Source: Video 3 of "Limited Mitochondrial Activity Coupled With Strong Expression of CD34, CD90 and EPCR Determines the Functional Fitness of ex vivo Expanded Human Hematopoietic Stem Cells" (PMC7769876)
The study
The authors culture human CD34+ cells from umbilical cord blood with a cytokine cocktail (SCF, FLT-3 ligand, TPO, IL-3), alone or with valproic acid (VPA), and examine surface markers, gene expression, mitochondrial membrane potential and stem cell function in the cultured cells.

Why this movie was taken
CD34+ cells were placed at random, one per well (also called a pen), in a Berkeley Lights nanofluidic chip, so that whatever is later in a well can be traced to one starting cell. This movie shows one representative well perfused with medium containing cytokines plus VPA, at 37°C and 5% CO2; a companion movie shows cytokines alone. The view is grayscale brightfield, with no fluorescent marker shown, and is a single panel with parts of neighbouring wells at the sides. Images were acquired every 2 h over a 7-day culture; the file has 30 frames, so the interval between its frames is uncertain. No clock or scale bar is visible in the frames seen.

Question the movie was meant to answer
What happens over the culture period in a well that was loaded with a single CD34+ cell and kept in cytokines plus VPA?

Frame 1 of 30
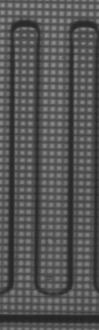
The system is a single human cord-blood CD34+ cell confined in a nanofluidic pen, so any cells that later accumulate there should be its descendants. The pen appears to be the U-shaped chamber, closed at its rounded base and open at the other end toward the channel; in chips of this kind, nutrients and waste move between channel and pen by diffusion (PMC6123811). CD34+ cells are a mixed population, mostly committed progenitors with a few true stem cells, and many freshly isolated ones are quiescent. SCF, FLT-3 ligand, TPO and IL-3 signal through surface receptors to support survival and drive cell-cycle entry; in another time-lapse study of cord-blood CD34+ cells the first division came at 58 h on average (PMC5531424). VPA inhibits histone deacetylases, keeping chromatin more acetylated, which can help preserve primitive gene expression and may alter division. The movie tests whether this founder survives, divides, moves or dies.

For now the pen holds no visible colony, as expected at the start. An unlabelled, nearly transparent blood cell is hard to see over the chip's regular lattice. The lattice is disturbed by a small, compact spot about two spacings from the base, and more faintly about seven spacings up. Either could be the founder: the spot near the base is plainer but small, while the fainter patch could be a flat, low-contrast cell. This frame cannot settle which, or whether the cell is cycling.

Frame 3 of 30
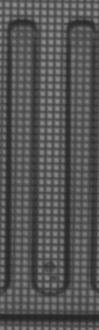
The founder is now probably a living, motile cell. A rounded body, about two lattice spacings across, has become clearer between three and four spacings above the closed base. The fainter upper disturbance from the start first shifted toward one side wall, still about seven spacings up, and then appears to have moved down to this position, while the small spot at the base stayed nearly in place. The upper body is therefore the better candidate for the founder.

CD34+ cells are known to crawl using actin and myosin, and confined cells can also be carried passively. A dark band, probably a gas-liquid boundary, briefly crossed the pen mouth and then cleared, so fluid movement may have contributed.

Two spots are not evidence of division here, since both were faintly present from the start; the smaller one, only about one spacing across, could be debris or a second, smaller cell. No colony has formed, consistent with a founder still preparing for its first division, though cell-cycle state is invisible in brightfield.

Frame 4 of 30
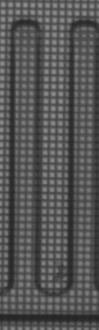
The founder candidate is still shifting position near the closed base and shows no visible sign of division. Measured against the pen walls, because the whole view slid sideways, the upper body has moved about one lattice spacing toward a side wall, and its rounded outline has become less distinct. The smaller spot beside the base kept its place.

One body moving while its close neighbour stays put modestly favours active crawling over bulk flow, although a spot stuck to the floor would also resist flow. CD34+ cells in other cultures often polarize and crawl by actin-driven protrusion and rear contraction. A change of shape or focus could explain the weaker outline here, so it is not evidence of death.

The two spots now lie close together but remain the same pair seen earlier, so they need not be daughters. With no added body, the founder has probably not divided yet; whether cytokines have already pushed it into the cell cycle cannot be seen.

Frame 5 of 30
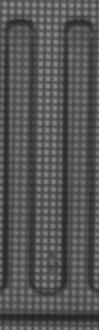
The founder candidate and its small companion have moved past each other near the closed base. Measured against the pen walls, the larger rounded body lies between three and four spacings from the base, a little less than one spacing closer to the mouth than before. A small, compact spot now sits about five spacings up, just beyond it on the mouth side, whereas the compact spot had been about two spacings up, on the base side.

If this is the same spot, it travelled about three spacings while the cell moved less than one, so the two did not simply drift together. It could be a small motile cell, or a dense fragment pushed or carried by the crawling founder; its small size favours the fragment, but brightfield cannot decide. In another time-lapse study, cord-blood CD34+ founders polarized and began moving actively within hours (PMC5531424), so a crawling founder is plausible here.

There is still one cell-sized body, and I see no rounding or splitting, so nothing yet indicates a first division. Any effect of VPA on chromatin or the cell cycle cannot be seen in brightfield.

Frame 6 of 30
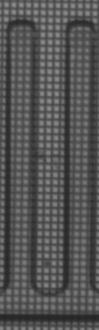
The founder has probably left the base and may have divided. Roughly halfway up the pen, where nothing lay before, the lattice is now disturbed by two parts, one beside a side wall and a fainter one nearly two spacings across from it. Near the base only the small, compact spot remains, about a spacing to the side and a spacing lower than before; no cell-sized body is left there. The separation, about 14 lattice spacings, rules out one elongated cell.

The larger body therefore probably migrated toward the mouth. That is several cell diameters, which an actin-driven crawl could plausibly cover in the hours between frames. The small spot's staying behind argues against bulk flow moving both equally, although a loosely attached cell could still have been carried.

The paired mid-pen disturbance could be two daughters lying close together, which would put the first division in the interval just past, or one cell spread across the pen. No splitting is visible, so a first division is a possibility rather than an observation.

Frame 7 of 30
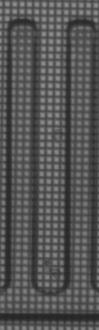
The pen now holds two well-separated cell-sized bodies, so the founder has probably completed its first division. One lies between two and three spacings from the closed base, where only the small, compact spot was before; the other is about 22 spacings up, some three spacings closer to the mouth than the mid-pen patches were. The compact spot itself has not moved and now sits diagonally beside the basal cell.

The simplest reading is that the mid-pen patches were two daughters and that they went opposite ways, one back to the base and one on toward the mouth. The basal cell is unlikely to have split from the compact spot, which is unchanged in size and place. No rounding or cleavage was caught, and a cell entering from the channel cannot be excluded, but in T cells grown in chips of this kind fewer than 2% of empty pens gained visible cells over three days (PMC6123811).

Departures in opposite directions favour individual actin-driven crawling over a shared drift. VPA has not stopped movement, and probably not the first division, though one well cannot show whether it changed the timing.

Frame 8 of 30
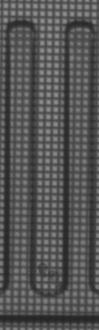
The founder's two probable daughters now lie side by side near the closed base. Two cell-sized bodies, the clearer one with a rounded outline close to two lattice spacings across, sit about three spacings from the base and touch or nearly touch. The far body is no longer visible up the pen, and one body has been added at the base, so that cell most likely crawled back to its sister rather than dying or leaving.

The small, compact spot has changed place again. It now lies close to the base on the other side of the pair, and the rounded cell occupies roughly the place where it was. Its movement from one flank of the cells to the other fits a small fragment pushed about by crawling cells, although a small cell remains possible.

The count of cell-sized bodies is unchanged at two, so there is no new sign of division. The long trip and return, about 18 spacings between frames, suggests rapid crawling, with drift in the fluid not excluded.

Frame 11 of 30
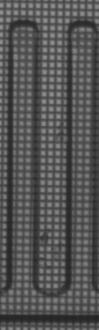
The founder's lineage now probably numbers four cells, the strongest sign of proliferation so far. The basal pair first became a looser group of two to three bodies around the closed base. That group has now moved a few lattice spacings toward the mouth, where three separate bodies lie roughly five to eight spacings up, leaving only the small, compact spot near the base, while a separate cell-sized disturbance lies beyond the pen's midpoint, about 22 spacings up. The area of disturbed lattice is also larger than when only two cells were visible.

Two cells becoming four is what a second round of division would give. Cytokine-driven division is the simplest explanation, so VPA has probably not blocked the cycle here. No cleavage was caught, however, and one cell can disturb several lattice squares, so the count is approximate. A cell entering from the channel is also possible.

The members changed spacing as they spread, which suggests individual actin-driven crawling, although their shared shift toward the mouth could include some fluid drift. Whether these cells remain primitive cannot be seen.

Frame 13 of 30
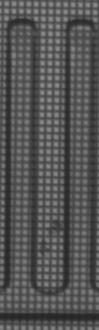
The founder's probable descendants are still moving and regrouping, but they show no further expansion. The looser group first separated into two patches, one about eight spacings up the pen and the other near the closed base. The base is now clear again, and the two patches sit about three lattice spacings apart, at roughly six and nine spacings up, on different sides of the pen. The upper patch is about twice the size of the lower, so it is probably a close pair or more; three to four cells fit best. The total area of disturbed lattice is about what it was when four bodies could be separated.

The lone body beyond the midpoint is gone. It probably crawled down into the group, though it could have left through the mouth or lost contrast.

The patches went in opposite directions before this regrouping, which favours individual actin-driven crawling over a shared drift. Motility suggests that at least some cells are alive in cytokines plus VPA, but no cleavage is visible, and whether VPA is slowing division cannot be judged here.

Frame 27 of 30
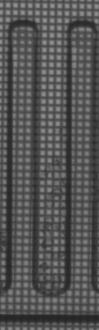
The founder's lineage has grown step by step into a colony. From the few cells near the base, the disturbed area of lattice rose with ups and downs, roughly doubling by the middle of this interval and reaching about three times its starting value by its end, while the solid partition beside the pen stayed regular, so this is not a general loss of focus. Many bodies now lie from the closed base to about halfway toward the mouth. Overlap prevents an exact count, but roughly ten or more cells is plausible, about three or four rounds of division if all came from one founder.

Cytokine signalling through SCF, FLT-3 ligand, TPO and IL-3 receptors has probably sustained cycling, with VPA failing to block it. The gradual rise suggests successive divisions rather than one late burst, though individual cleavages are not resolved.

The cells did not stay put as they multiplied. Partway through, the group loosened along the pen and one cell reached about two-thirds of the way to the mouth; in the next frame the others were packed near the base again, with none that far out. Loose, changing spacing fits non-adherent, crawling daughters, and growth centred on the basal half favours division within the pen over repeated entry from the channel. Brightfield cannot show whether these cells remain stem-like.

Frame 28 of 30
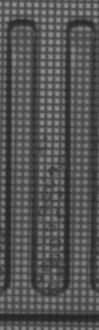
The colony is still growing as it rearranges. Measured against the pen walls, its members extend from the closed base to beyond the pen's midpoint, and the disturbed area of lattice has risen by about 40% in one frame interval while the contrast of the chip's lattice and the solid partition barely changed. More cells are the likeliest reason, though spreading, or a cell coming into better focus, could add to it; a figure near fifteen would fit.

The gain is largest a few spacings above the base, where rounded outlines now crowd squares that were more open before, and it continues through the middle of the pen. Farther up, a distinct rounded body stands out near the colony's leading part, with only faint disturbance beyond it.

Individual positions have changed with no common shift of the whole group, which favours individual actin-driven crawling by loosely attached cells. Some rounder bodies could be cells preparing to divide, but crawling cells also round up, and no cleavage is visible. Many descendants are evidently alive in cytokines plus VPA.

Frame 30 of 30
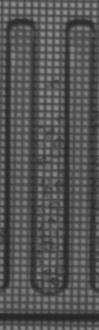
The colony first filled out and then spread toward the mouth. In the earlier part of this interval the cells became more crowded than at any previous time, from the base to beyond the pen's midpoint, with the disturbed area about a third larger, so proliferation probably continued. In the final frame that total is nearly unchanged but its distribution has shifted: the continuous part now reaches about two-thirds of the way up the pen, with a separate disturbance, probably a lone cell, four to five lattice spacings farther on. Meanwhile the middle and the zone just above the base have thinned, leaving several regular squares around one distinct cell at the base.

A constant total with an advancing front favours redistribution over new cells in this last step, by actin-driven crawling, perhaps helped by crowding or slow fluid drift. Attraction to fresher medium near the mouth is only a guess.

Over the whole culture, the founder's probable lineage grew from no visible colony to perhaps fifteen to twenty-five loosely spaced cells, about four or more rounds of division, so cytokines plus VPA permitted survival, movement and division. Stemness and VPA's own effect remain unresolved without markers and replicate wells.

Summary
A cord-blood CD34+ founder in a diffusion-fed pen can build a colony only if it survives, enters the cell cycle and keeps its daughters inside. SCF, FLT-3 ligand, TPO and IL-3 are known to support survival and cycling, while VPA inhibits histone deacetylases; neither action is directly visible here. If the 30 frames evenly span seven days, each step is about 5.8 h, so the days below are provisional.

One cell-sized body, with a smaller compact spot that may be a fragment, moved about near the closed base (frames 2–5, about day 0–1). Two cell-sized bodies were clear by frame 7 (about day 1.5), and probably four by frame 11 (about day 2.4). From frame 13 the lineage grew gradually: the lattice area disturbed by cells roughly doubled by frames 20–21 (about day 4.7), tripled by frame 24 and reached about five times its frame-13 value by frames 29–30, when perhaps fifteen to twenty-five cells occupied about two-thirds of the pen. Division is the best explanation for this gain, with crawling probably spreading the descendants.

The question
The well went from one cell-sized body to a loose colony, so the founder probably survived and proliferated in cytokines plus VPA. The movie answers this well for expansion, since growth is progressive and the regular lattice in the solid partition argues against a focus artefact. The exact count, division times and any deaths are unclear: no cleavage was caught, overlap hides cells, and the small spot at the start leaves single-cell origin dependent on the loading record. In the cytokine-only companion well, two bodies appeared at a similar time, but the colony then grew faster, packing most of its pen by about frame 23 and ending with roughly three times the disturbed area. That would fit slower expansion under VPA, but it is one pen per condition, each founder differs, and the two files may not share a clock. Brightfield cannot show stemness.

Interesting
First, the early cells seem highly motile: probable daughters were about 19 spacings apart in frame 7 and side by side in frame 8. Untreated cord-blood CD34+ cells also polarize and crawl within hours (PMC5531424), whereas VPA-treated mobilized CD34+ cells migrated less toward SDF-1 in one study (PMC5608703). Confidence in movement is high, in active crawling moderate; track membrane-labelled cells at minute intervals beside inert beads, with and without VPA and myosin or Arp2/3 inhibitors.

Second, growth in this well is steady but slow. From frame 13 to 30 the disturbed area doubled about every 5.5 frames, near 32 h if frames are even, against later cell cycles of about 20–22 h in untreated cord-blood cells (PMC5531424). Longer cycles, some non-dividing daughters, death or cells leaving could each explain it, and overlap makes area underestimate number. One report on mobilized cells found no change in cell-cycle phase with VPA (PMC5608703). Confidence is low to moderate; follow a FUCCI reporter and a death dye in many pens, with and without VPA.

Third, descendants stay loosely spaced and redistribute: from frame 29 to 30 the total is nearly constant while the front advances and the zone above the base thins. Crowding, weak adhesion or attraction to fresh medium could drive this. Confidence in the spread is moderate, in any cause low; reverse or flatten the nutrient gradient, and stain recovered cells for CD34, CD90 and adhesion molecules.

